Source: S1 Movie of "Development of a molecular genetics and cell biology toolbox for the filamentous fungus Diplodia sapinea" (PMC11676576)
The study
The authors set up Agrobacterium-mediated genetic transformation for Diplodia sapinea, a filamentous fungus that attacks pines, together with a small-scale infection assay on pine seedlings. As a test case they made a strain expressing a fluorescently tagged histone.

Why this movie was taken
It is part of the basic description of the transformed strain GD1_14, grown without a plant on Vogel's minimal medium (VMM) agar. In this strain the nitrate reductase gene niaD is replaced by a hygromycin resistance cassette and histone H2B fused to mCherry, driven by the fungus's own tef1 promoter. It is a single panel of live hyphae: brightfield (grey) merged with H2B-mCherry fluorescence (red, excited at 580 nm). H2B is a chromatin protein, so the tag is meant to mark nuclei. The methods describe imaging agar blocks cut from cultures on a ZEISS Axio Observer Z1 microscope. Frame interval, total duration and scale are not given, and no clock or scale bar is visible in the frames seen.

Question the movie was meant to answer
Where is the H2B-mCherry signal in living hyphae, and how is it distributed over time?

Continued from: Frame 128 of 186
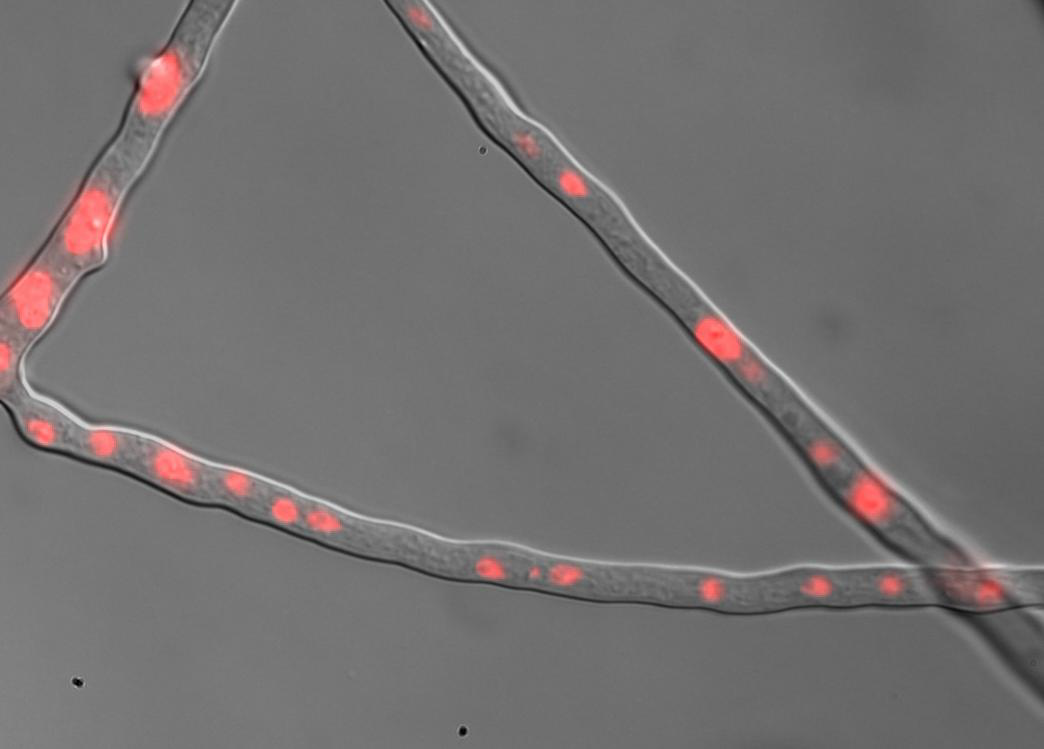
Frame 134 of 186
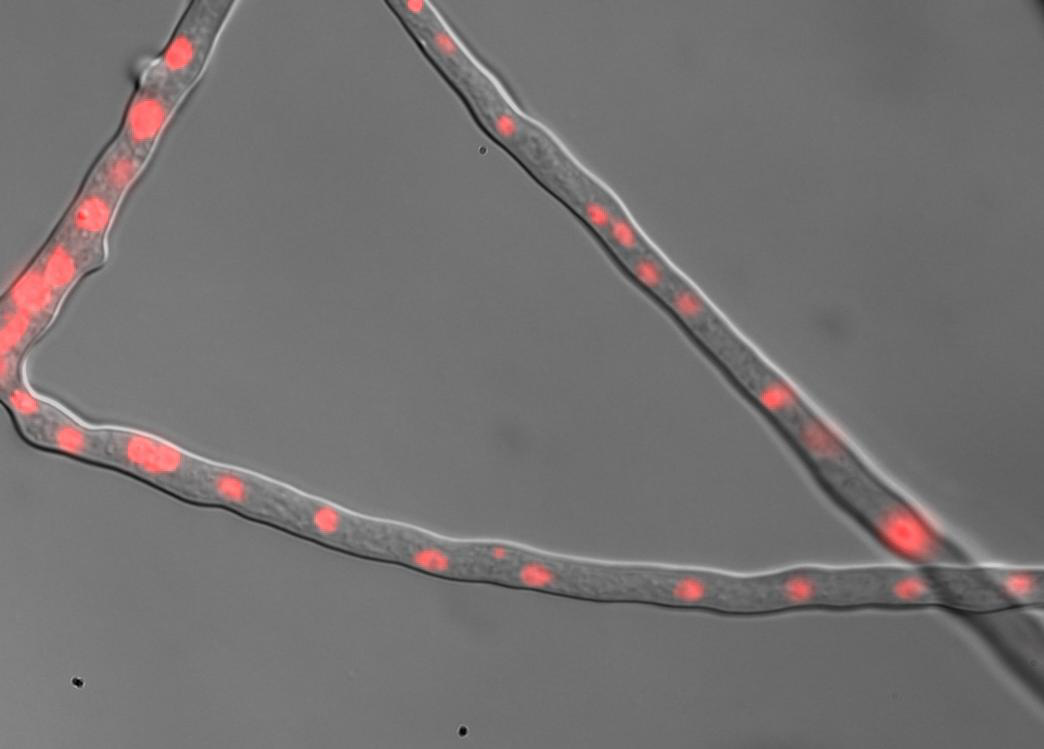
The branch spaces its nuclei out, mostly without forward travel. Those short of the crossing drift slightly back toward the bend while the ones nearest it edge tipward, so bunches and the wide gap give way to nearly even intervals. Known microtubule-based spacing of nuclei in other fungi could explain this; uniform flow could not. The tiny body touches a larger nucleus, then parts from it.

In the older arm, crowded H2B-mCherry signal unpacks into a file of nuclei. The body beyond the flank bulge is replaced by two smaller ones, and several emerge near the bend. This favours clusters over enlarged nuclei. The bright spot at the bulge turns dark within what is probably the same body, as a refractile granule does when focus shifts slightly, so its carrier has probably stayed.

In the neighbouring hypha, a large nucleus advances, stalls near the crossing, then resumes, while smaller followers bunch behind it. One compact follower becomes two touching bodies, resembling division, but they look merged again, so overlap is equally plausible.

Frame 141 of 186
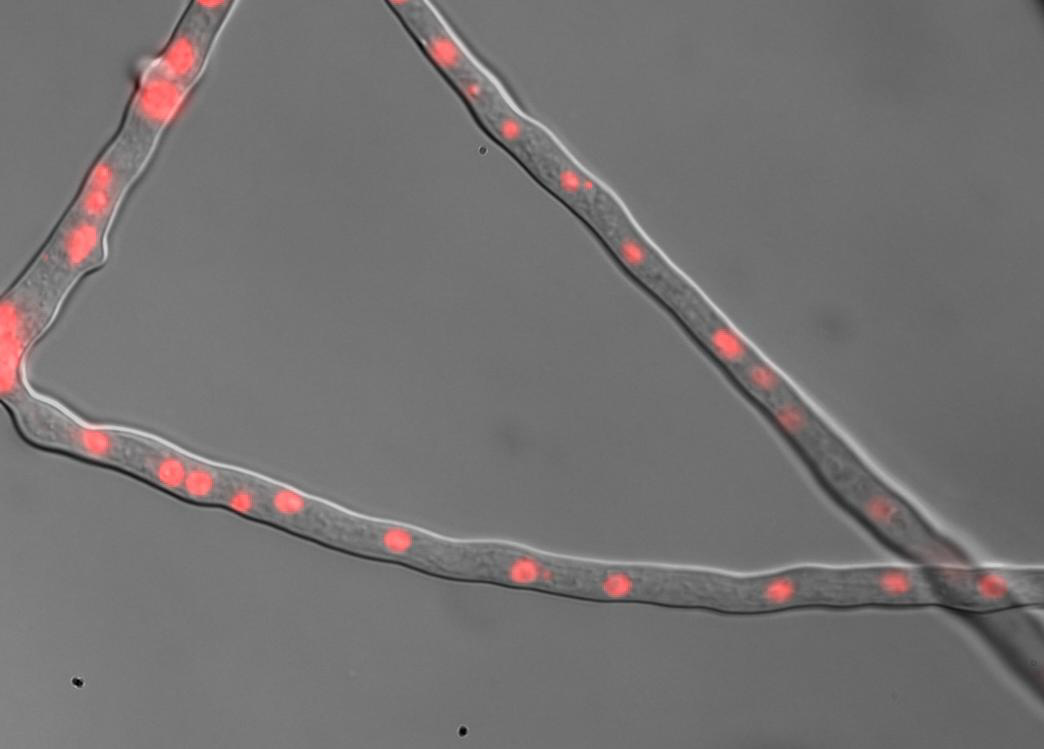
The branch resumes tipward nuclear transport after a brief backslip. Its H2B-mCherry nuclei first advance slightly, then retreat together, and the one nearest the bend apparently returns to it. Most then move forward over the last few frames, consistent with a fluctuating shared flow. Two nuclei nevertheless stop while those on both sides still advance, so local motors or tethers probably hold individual nuclei against the flow. No replacement arrives from the crowded bend.

The large, grainy body in the branch separates into two round nuclei and a smaller one. This supports a cluster and shows that the visible count can rise without mitosis, so a count alone cannot show division.

The older arm shifts nuclei away from the bend as the branch slips back, as one continuous backflow through both would do. The body with the bright spot leaves the flank bulge in this movement. The rest then form groups: large bodies lie farther from the bend, three nuclei emerge from a blurred mass beside the bulge, and others crowd at the bend.

The neighbouring hypha carries its large nucleus past the crossing and streams followers much faster than the branch. Tiny, sharp bodies among them could be nuclear fragments.

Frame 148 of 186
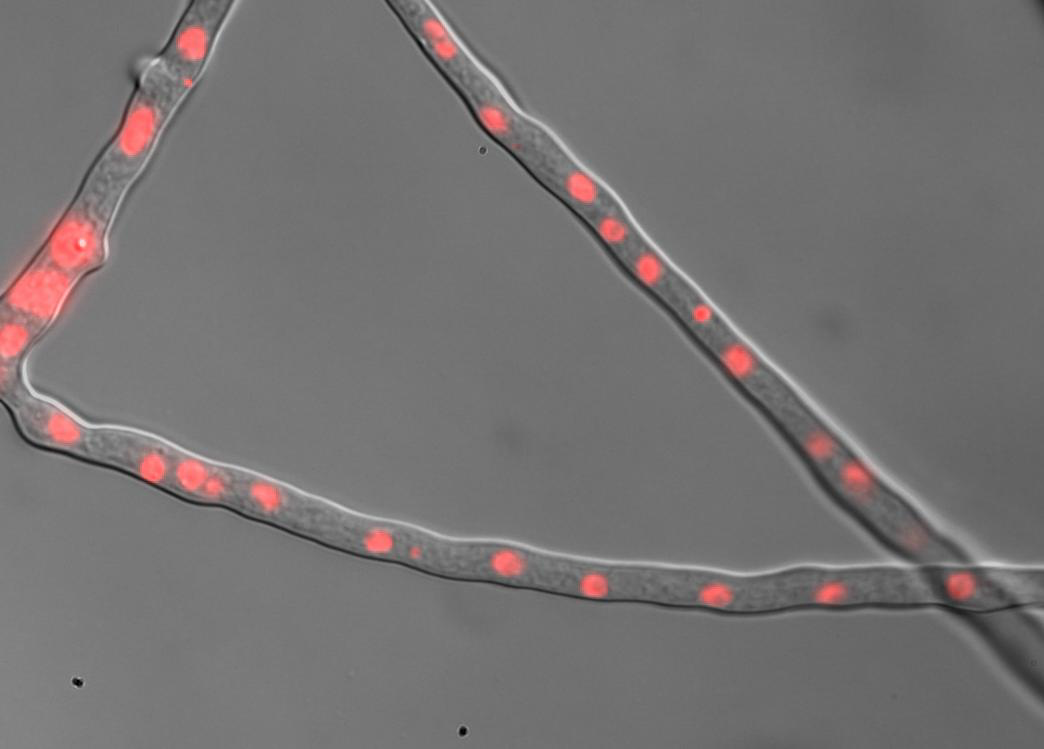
The older arm now sends a train of nuclei toward the bend, while the branch, after a slight advance, slips its nuclei back toward the same place. The H2B-mCherry mass at the bend clears early on, yet the branch gains no nuclei, so some probably leave through a connection out of view. This strengthens the earlier idea that the bend is a branch point.

In the older arm, a body with a bright spot comes back from the far part of the arm and reaches the flank bulge. If it is the one that left earlier, it has reversed direction. Bodies ahead of it crowd into a larger mass short of the bend.

In the branch, nuclei nearest the crossing slip back farthest. The tiny body falls back from one nucleus almost to the next, and a small nucleus catches a larger one, then drops behind it, so shared backflow cannot explain everything.

The neighbouring hypha still streams tipward; a file keeps its order, then slows together, as bulk flow predicts. No division is resolved.

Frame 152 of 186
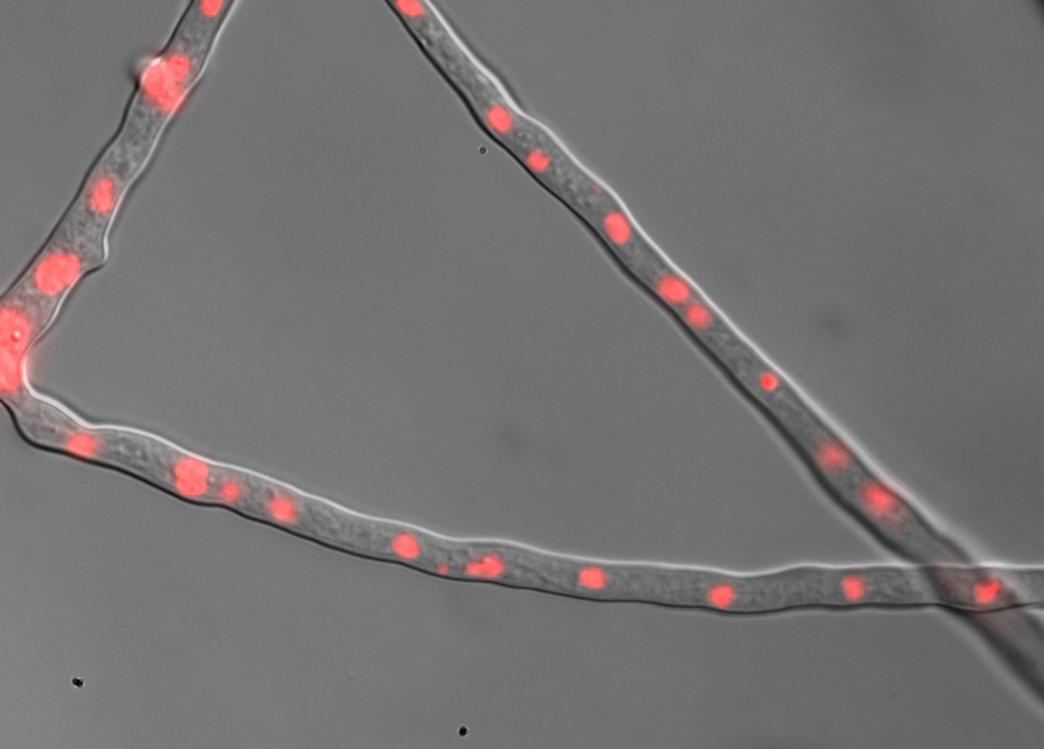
The older arm delivers its nuclei to the bend in a convoy. The H2B-mCherry body with the bright spot leaves the flank bulge at once and reaches the bend by the end, while the large body behind it passes the same pocket without stopping. The pocket's shape alone therefore cannot explain the earlier holds. The follower tapers at both ends as it passes and then rounds up, probably because motors or flow stretch it. A new cluster forms farther back in the arm.

The branch still takes in no extra nucleus from the crowded bend, although leading bodies there move out of view, which again fits a hidden connection. Within the branch, one nucleus slips back and then stays while the tiny body and a nucleus behind close on it, and those nearest the crossing advance. Such convergence points to local transport superimposed on flow. Another pair merges by overlap.

The neighbouring hypha continues its faster tipward stream. No division is resolved.

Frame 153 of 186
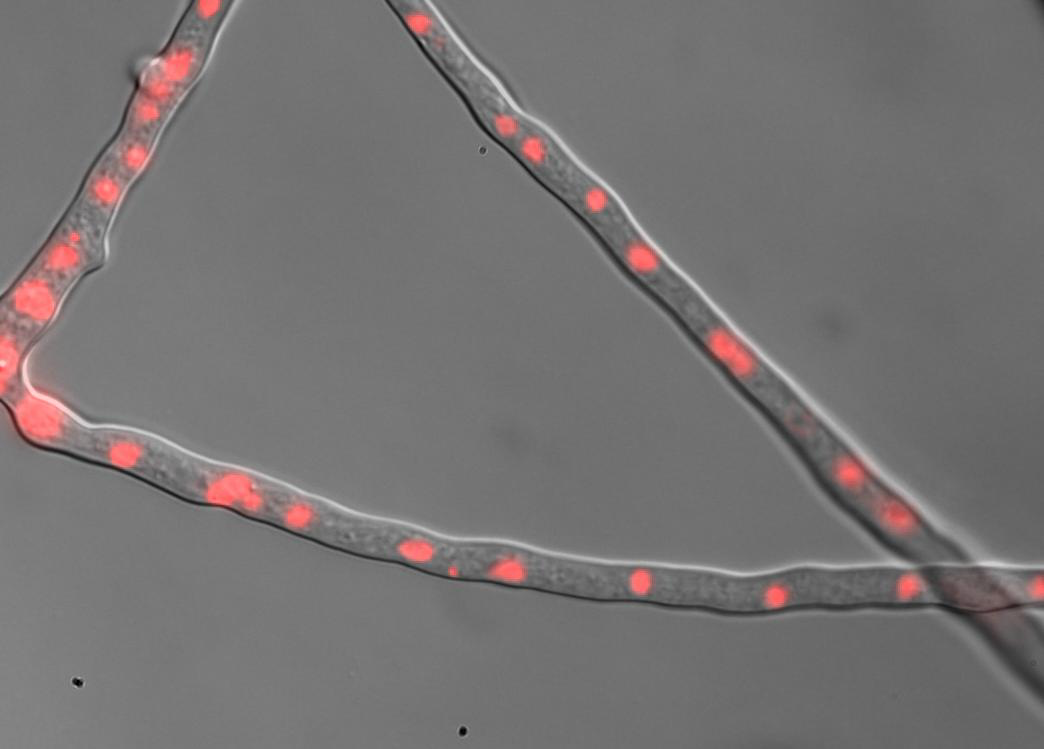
The bend now feeds the branch directly. The crowded H2B-mCherry mass there divides, and a large body, probably its leading part, rounds the corner into the branch, while the body with the bright spot stays behind at the bend. This corrects my last note's view that the branch was taking nothing in, and it supports the older arm as a source, although a hidden connection may still take some nuclei.

The branch ends its backslip, and all its nuclei move tipward together, suggesting a restored forward flow. Nuclei near the bend and near the crossing travel several times farther than those midway, including the tiny body. They therefore bunch behind the slow stretch and spread out ahead of it. Flow alone would move them more evenly, so local tethers or motors probably hold the middle ones back.

In the older arm, the rear cluster strings out into several small nuclei trailing toward the bend. The rise in visible bodies probably reflects unpacking, since no division is resolved.

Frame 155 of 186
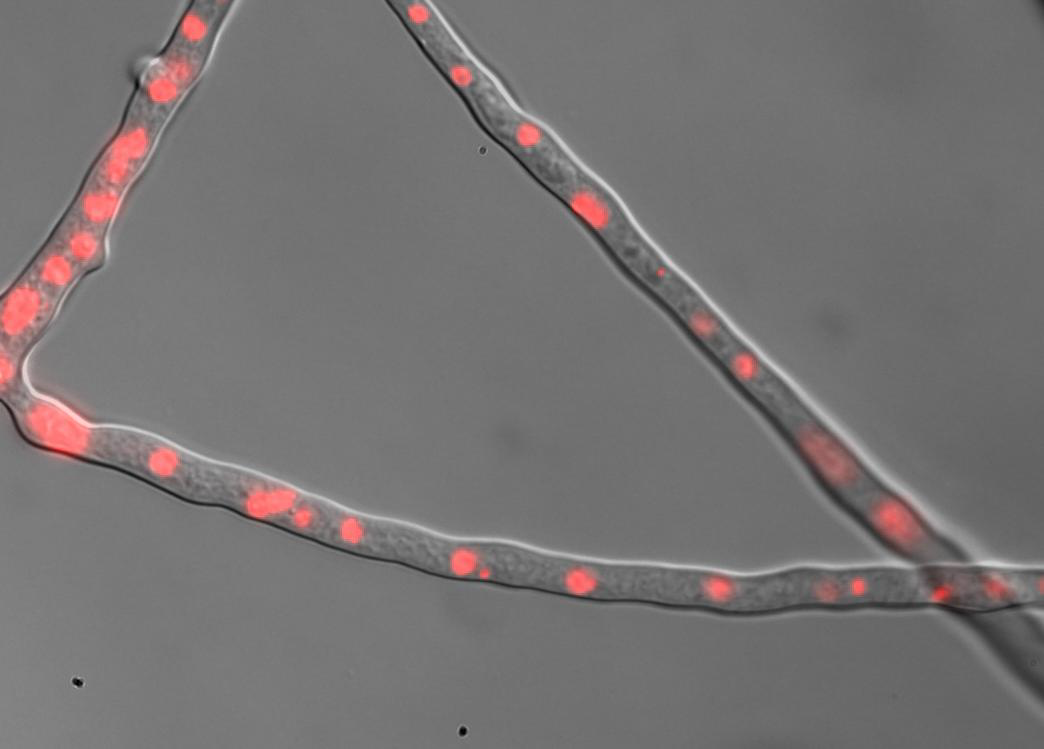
The branch now carries its nuclei tipward along its whole length, faster in the second half of the interval. Nuclei midway to the crossing, slow in my last note, now travel farthest, so whatever held them was brief; a lasting tether there is unlikely. The tiny body lags, letting the nucleus behind close on it, so the shared flow is still modified locally. The large H2B-mCherry body that rounded the bend advances least and stretches to fill the tube, probably a crowded packet slowed by wall drag.

The older arm's convoy compresses: its large leader nearly stalls short of the bend while followers close up past the flank bulge. A second nucleus in this file also has a pale spot, so my tracking of one individual by that mark is less secure.

Near the crossing, a faint and a small sharp body lie where one nucleus was expected. Division, unpacking or focus could explain them. The neighbouring hypha's nuclei shift too far between frames to be matched with confidence, so their direction and speed are unclear here.

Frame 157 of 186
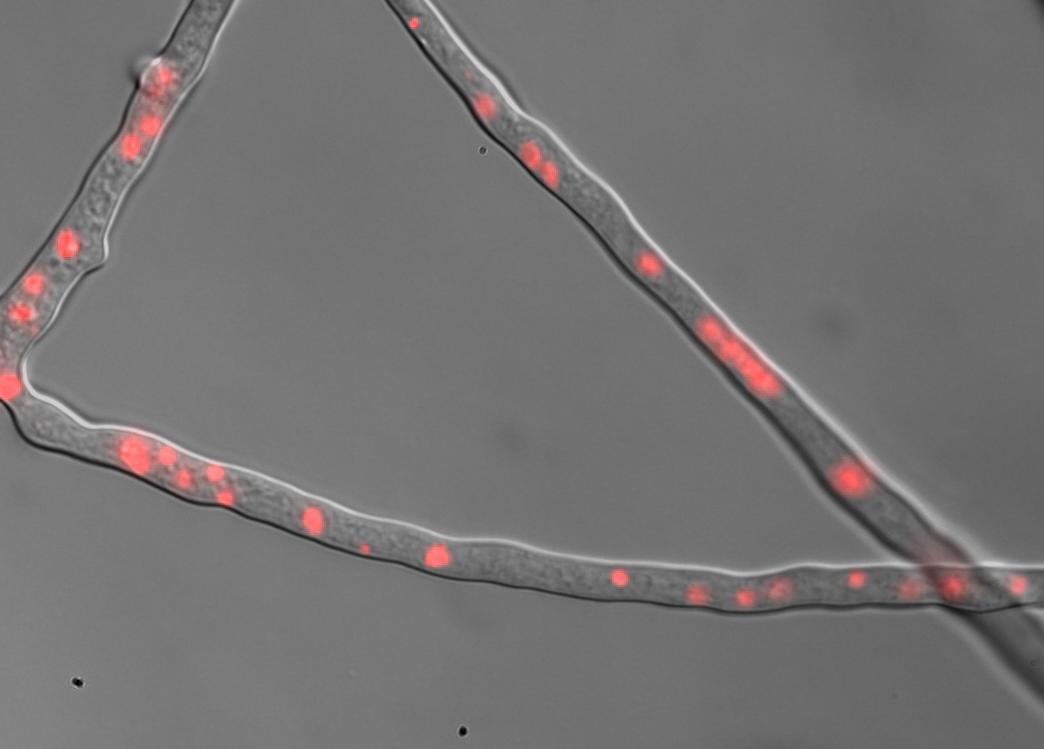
The branch reverses again and sends its nuclei back toward the bend, slowly at first and then several times faster. Neighbouring nuclei keep their order and spacing, and the tiny body travels with them, so bulk backflow best explains this. The large H2B-mCherry body that had entered the branch apparently returns with the flow, so the feeding I described was short-lived.

The branch also seems to begin another mitotic wave at its tipward end. Near the crossing, single nuclei give way to small, sharp bodies with faint partners, and the tipward stretch goes from about four nuclei to six even as nuclei retreat. Just past the bend, small bodies appear in two close pairs where fewer were expected; one round nucleus may have divided, but the lobed cluster beside it could have unpacked. Those between are still large.

The older arm crowds its convoy at the bend, then loses much of it from view within one frame. The nuclei may have left through an unseen connection or moved back up the arm; the gap between frames is too coarse to tell.

The neighbouring hypha at first advances while the branch slips back, so the two flows can differ. It then packs several nuclei into one long file, in a direction that cannot be followed.

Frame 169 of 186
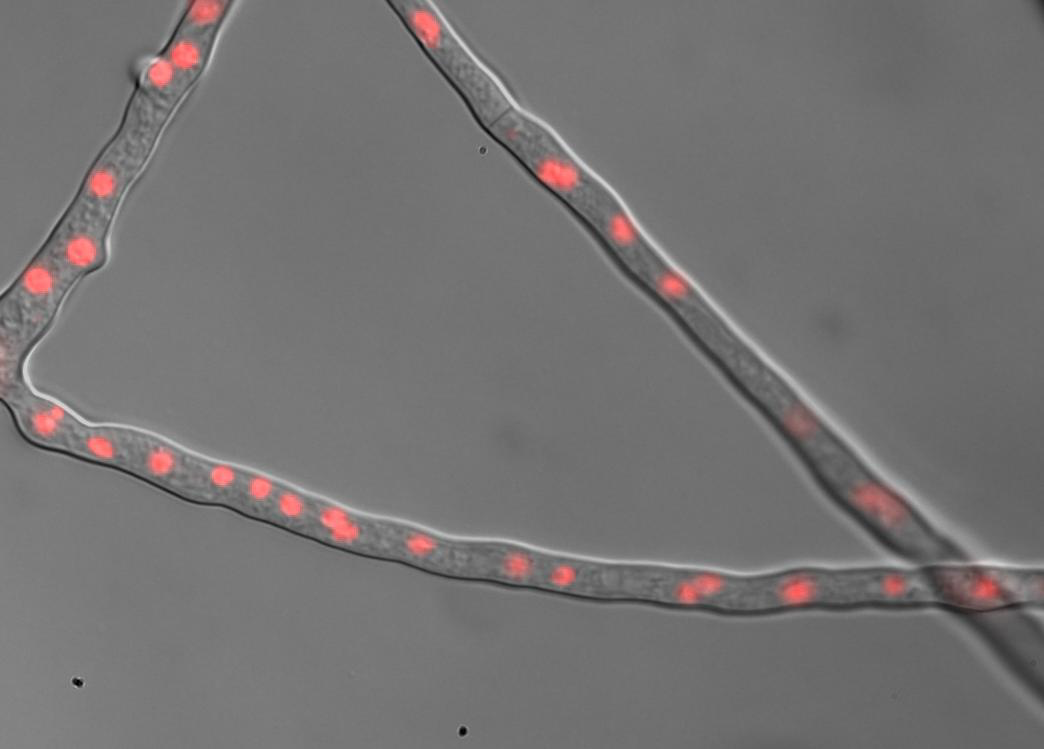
The neighbouring hypha builds a septum and stops streaming. A thin line appears across it at about frames 162 to 163, where none was visible before, and darkens afterwards, as a new cross wall would. In *Neurospora*, septa form by inward growth and keep a central pore through which nuclei pass (PMC4011870). Nuclei lie on both sides, but after the line appears they hover or oscillate instead of advancing tipward. The wall may throttle the flow, or the flow may have failed first; movement just before septation is too large between frames to follow.

The branch goes on slipping back for the first few frames, and this itself refills the empty stretch beside the bend. Its nuclei then mostly hover or drift back, apart from a brief tipward surge. The division wave reaches nuclei nearer the bend: large H2B-mCherry nuclei give way to compact ones and close pairs, and within a few frames nearly all are small. About 15 remain, ending near the bend as a file of mostly single, round bodies. Some may have entered from the bend, but the refill does not require it.

The older arm crowds nuclei beside the flank bulge, then spaces them into distinct round bodies, one lying against the pocket, while signal at the bend fades.

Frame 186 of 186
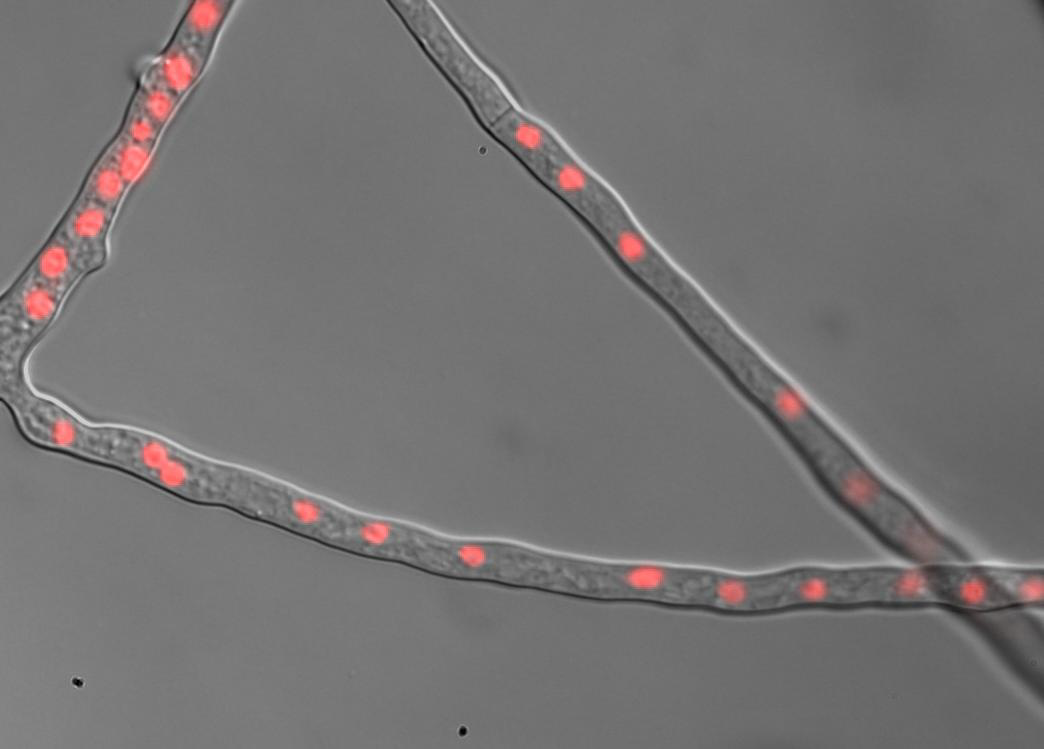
The branch sends its nuclei back toward the bend in two retreats, separated by a short tipward surge, and loses some of them. Its H2B-mCherry bodies keep a recognisable order as they move, fitting bulk flow that reverses, and about 12 remain of roughly 15. Some pairs tighten or separate on the way, so local transport probably still acts. In *Neurospora*, nuclear migration involves cytoplasmic flow and can be reversed by osmotic gradients (PMC6775453).

The older arm first nearly empties, then fills with about nine closely spaced nuclei as the bend clears. Some may have come from the branch, but lookalikes and the hidden part of the bend leave the source open. No division is resolved, and the flank bulge has still not grown out.

In the neighbouring hypha, the septum line keeps darkening. A tiny body lies against its tipward side and then one appears behind it, which could be passage through a pore. The segment behind the septum holds fewer nuclei and is empty by the end, while those ahead oscillate without net advance.

To the end, the signal stays in discrete nuclei that move in both directions, with little in the cytoplasm.

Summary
*Diplodia sapinea* hyphae are walled, multinucleate tubes that grow at the tip while flow and, probably, motors redistribute nuclei through shared cytoplasm. From frames 1 to 38 one hypha extended steadily from its bend, crossed its neighbour without visibly fusing and left view, drawing nuclei behind its apex. Visible nuclei in this branch rose from about three (frame 1) to nine (frame 24) and 15 (frame 95), by supply and by division, then fell to about 12 (frame 186). Its nuclei condensed, then became smaller and more numerous in waves near frames 38, 93 and 156, best explained by near-synchronous mitosis. Net tipward transport held until about frame 95; later the nuclei hovered, surged forward (153–155) or slipped back (144–148, 156–160, 175–181). The older arm gathered nuclei into clusters, held some beside its flank bulge (frames 56–121) and later strung them into files. The neighbouring hypha mostly streamed tipward, usually faster, until a septum formed in it at frames 162–163 and its nuclei stopped advancing. Order-preserving movement suggests bulk flow; nuclei that lagged or moved oppositely suggest additional local transport.

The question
The movie answers partly. Location is clear: from frame 1 to frame 186, H2B-mCherry stays in discrete bodies with little cytoplasmic signal, as expected for chromatin in nuclei. Some dark interiors, probably nucleoli, support this, as does the condensation and halving of signal bodies, although no independent DNA stain confirms it. Distribution over time is clear in outline: nuclei fill the growing branch (frames 1–95), cluster in the older arm (128), enter the branch (153) and end as mostly separate bodies (186), moving both ways. Individual histories and exact counts remain unresolved because nuclei overlap, look alike, leave focus and sometimes move far between frames. Without interval or scale, speeds are only relative.

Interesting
1. The neighbouring hypha forms a thin cross line at frames 162–163, which darkens to the end; its nuclei stop streaming and the visible stretch behind is empty by frame 186. A new septum may restrict flow. Confidence is high for a septum, low for causation. Calcofluor staining, a pore marker and tracer particles, or laser ablation, could test this.

2. Branch nuclei divide in waves about 55 to 63 frames apart, tipward first in the two later waves. In the neighbour, nuclei shrink at other times, near frames 12, 62 and perhaps 130, so each hypha seems to keep its own nuclear clock. Confidence is high for the wave at frame 93, moderate for the others. A tubulin or nuclear-envelope marker at shorter intervals would confirm mitosis.

3. Branch nuclei slip back together while the neighbour streams tipward (frames 144–148), suggesting separate pressure-driven flows. Confidence is moderate to high for independence, lower for mechanism. Tracking tracer particles alongside nuclei, with osmotic shifts and microtubule or dynein disruption, could separate flow from motors.

4. The older arm repeatedly packs and unpacks nuclei, sometimes at the flank bulge, which never grows out. Clusters could buffer nuclear supply or merely reflect local jams. Confidence is high for clustering, low for function. Fast three-dimensional imaging and photoconversion of individual nuclei would reveal their fates.

